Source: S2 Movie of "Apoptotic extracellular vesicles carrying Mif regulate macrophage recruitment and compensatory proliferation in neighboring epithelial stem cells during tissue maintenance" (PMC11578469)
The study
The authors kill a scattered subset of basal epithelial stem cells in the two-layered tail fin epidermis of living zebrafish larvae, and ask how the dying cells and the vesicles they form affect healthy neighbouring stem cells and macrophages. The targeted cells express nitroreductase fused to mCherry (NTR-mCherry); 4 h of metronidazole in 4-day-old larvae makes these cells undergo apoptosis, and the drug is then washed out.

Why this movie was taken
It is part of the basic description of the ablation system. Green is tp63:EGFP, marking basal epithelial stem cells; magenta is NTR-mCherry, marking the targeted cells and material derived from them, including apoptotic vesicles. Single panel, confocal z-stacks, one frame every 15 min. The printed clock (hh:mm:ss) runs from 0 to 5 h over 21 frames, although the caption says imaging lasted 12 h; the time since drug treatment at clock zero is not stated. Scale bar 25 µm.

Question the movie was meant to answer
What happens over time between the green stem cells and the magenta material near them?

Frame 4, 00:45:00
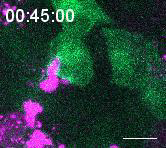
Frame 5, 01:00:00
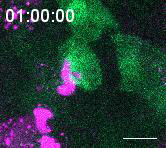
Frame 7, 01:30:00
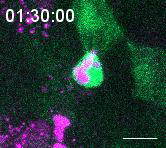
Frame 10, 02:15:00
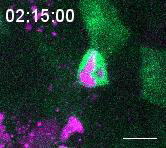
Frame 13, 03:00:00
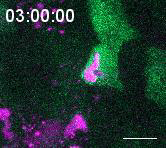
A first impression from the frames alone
Switch-like rounding during uptake, then partly sudden re-spreading, without division or death. Seen: within one 15 min interval (01:15-01:30) the spread cell becomes compact, its border with the stem cell above narrows to a tip, and the mass jumps with it. It stays compact for about 1 h, then visibly flattens and regains a broad border between 02:30 and 02:45, and keeps extending afterwards. Known: basal cells usually round for mitosis, delamination or death; none of these follows. Inference: large-cargo uptake may use a temporary programme of cortical contraction and reduced adhesion, with a narrow tether to the neighbour preventing loss from the sheet. An aborted mitotic entry or delamination is also possible.

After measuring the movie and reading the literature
Skin stem cell contracts while swallowing dead neighbour
In one film of a living zebrafish fin, one skin stem cell abruptly shrank its footprint by about a third as the last of a dead neighbour moved within its outline, stayed compact for about an hour, then partly flattened again without visibly dividing or dying.

What cannot be tested comes first. The film has no marker for contractility, adhesion or cell cycle, no depth view, and no stem cells away from debris, so cause and mechanism stay open. The full event is seen in one cell of one movie.

Between 01:15 and 01:30 the stem cell touching the large magenta mass changes abruptly. Its area falls from 873 to 568 µm² while its summed green changes by only 6%. Neighbouring cells keep the same segmented brightness, and the upper cell keeps its width away from the contact. One cruder brightness control did rise. Together these favour a spread cell gathering itself into a smaller, probably thicker one.

In the same interval the mass shifts 13-15 µm against the surrounding tissue, and the fraction within the cell outline rises from about 0.68 to 1.0, where it stays. Contraction and completion of uptake thus coincide; 15 min sampling cannot order them, and a flat projection cannot prove enclosure. The edges refine the picture: the lower free edge draws in by 6-7 µm and the right edge fails to follow the tissue, but the left edge, where the mass lies, does not retract. The mass moves further than the lower edge, which favours drawing-in over simple carrying, though rotation could contribute.

The reader's wording needs softening. The cell is a teardrop, not a sphere. The border narrows to about 4-5 µm at higher thresholds but remains 15 µm at a low one, so a tether is not shown. Re-flattening is mixed: brightness drops sharply at 02:30-02:45, but the border widens earlier, area returns gradually, and the original footprint is never regained.

The best account for this cell is contraction accompanying uptake of a large corpse. Passive release of the free edge is the main rival. Aborted mitosis or delamination is less likely, as no daughter, halving of green or loss from the sheet is seen, but neither is excluded.

The paper cites the movie only as engulfment. In S1A, two of two engulfing cells look more compact by 02:44, without comment, and none is shown re-flattening. S4, S8, S10 and S11 show no uptake over time.

The nearest paper opened, PMC13522565, describes transient myosin II at the cup in zebrafish epithelium and whole-cell rounding when E-cadherin is lost; mutant epidermal cells round and reintegrate. What remains new is one unmutated larval stem cell completing a compact-and-partly-re-flatten cycle during uptake. It is a credible single case, not an established behaviour.

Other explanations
1. Passive retraction: the free edge detaches or tension is released, carrying an attached corpse. FOR: the lower edge is free; tissue drift slows to 1-3 px per frame right after. AGAINST: neighbours and second mass do not deform or jump, and the mass moves more than the edge, although rotation of the mass could contribute. No tension or adhesion test. About 0.22.

2. Mitotic rounding, aborted or with an out-of-plane division. FOR: transient compact bright phase; about 63% of engulfing cells later divide according to the authors. AGAINST: compact for at least 60 min, teardrop, no second daughter, no halving of green at re-flattening. The later slow loss of green and the lack of a nuclear marker leave it open. About 0.12.

3. Aborted delamination with reintegration. FOR: narrowed contact; rounded zebrafish epidermal cells can reintegrate. AGAINST: contact never visibly lost; no depth view. About 0.08.

4. Focus, gain, splice or wrong-cell artefact. AGAINST: segmented neighbours stable, landmarks match at 0.92-0.96, inner vesicle present before and after. FOR: the box control rose. About 0.03.

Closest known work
Nearest: PMC13522565 (opened). Same: zebrafish embryo surface epithelium engulfing apoptotic cells, myosin II transient at the cup. Differs: whole-cell rounding with apical shrinkage reported in E-cadherin-deficient tissue, rescued by blebbistatin. Left as new: one unmutated larval basal stem cell that compacts as a whole during uptake and partly re-flattens.

PMC8496789 (opened). Same: zebrafish epidermal cells round reversibly and are reintegrated. Differs: periderm, myosin Vb mutant, no engulfment.

PMC6400930 (opened). Same ablation system, p63 cells engulf bodies and later divide; no contraction cycle found in the passages read.

PMC11390485 (opened by keyword): hair-follicle stem cells clear corpses; no such cycle found.

PMC8585483 (not opened; abstract): force and target constriction in macrophage phagocytosis.

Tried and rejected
First script failed on an import. Automatic neck finding jumped between rows or merged the upper cell or debris; areas and widths are from a check, with search rows set by hand and three thresholds. Global phase correlation mixed cell and tissue motion; replaced by local landmarks. The box brightness control was unstable. The automatic edge of the right-hand cell failed in frames 4-6 and is not used. My first version said the left edge retracts; a check shows it does not, and this is corrected. S1 and S3 movies lack labelled stem cells. S1A was judged by eye.

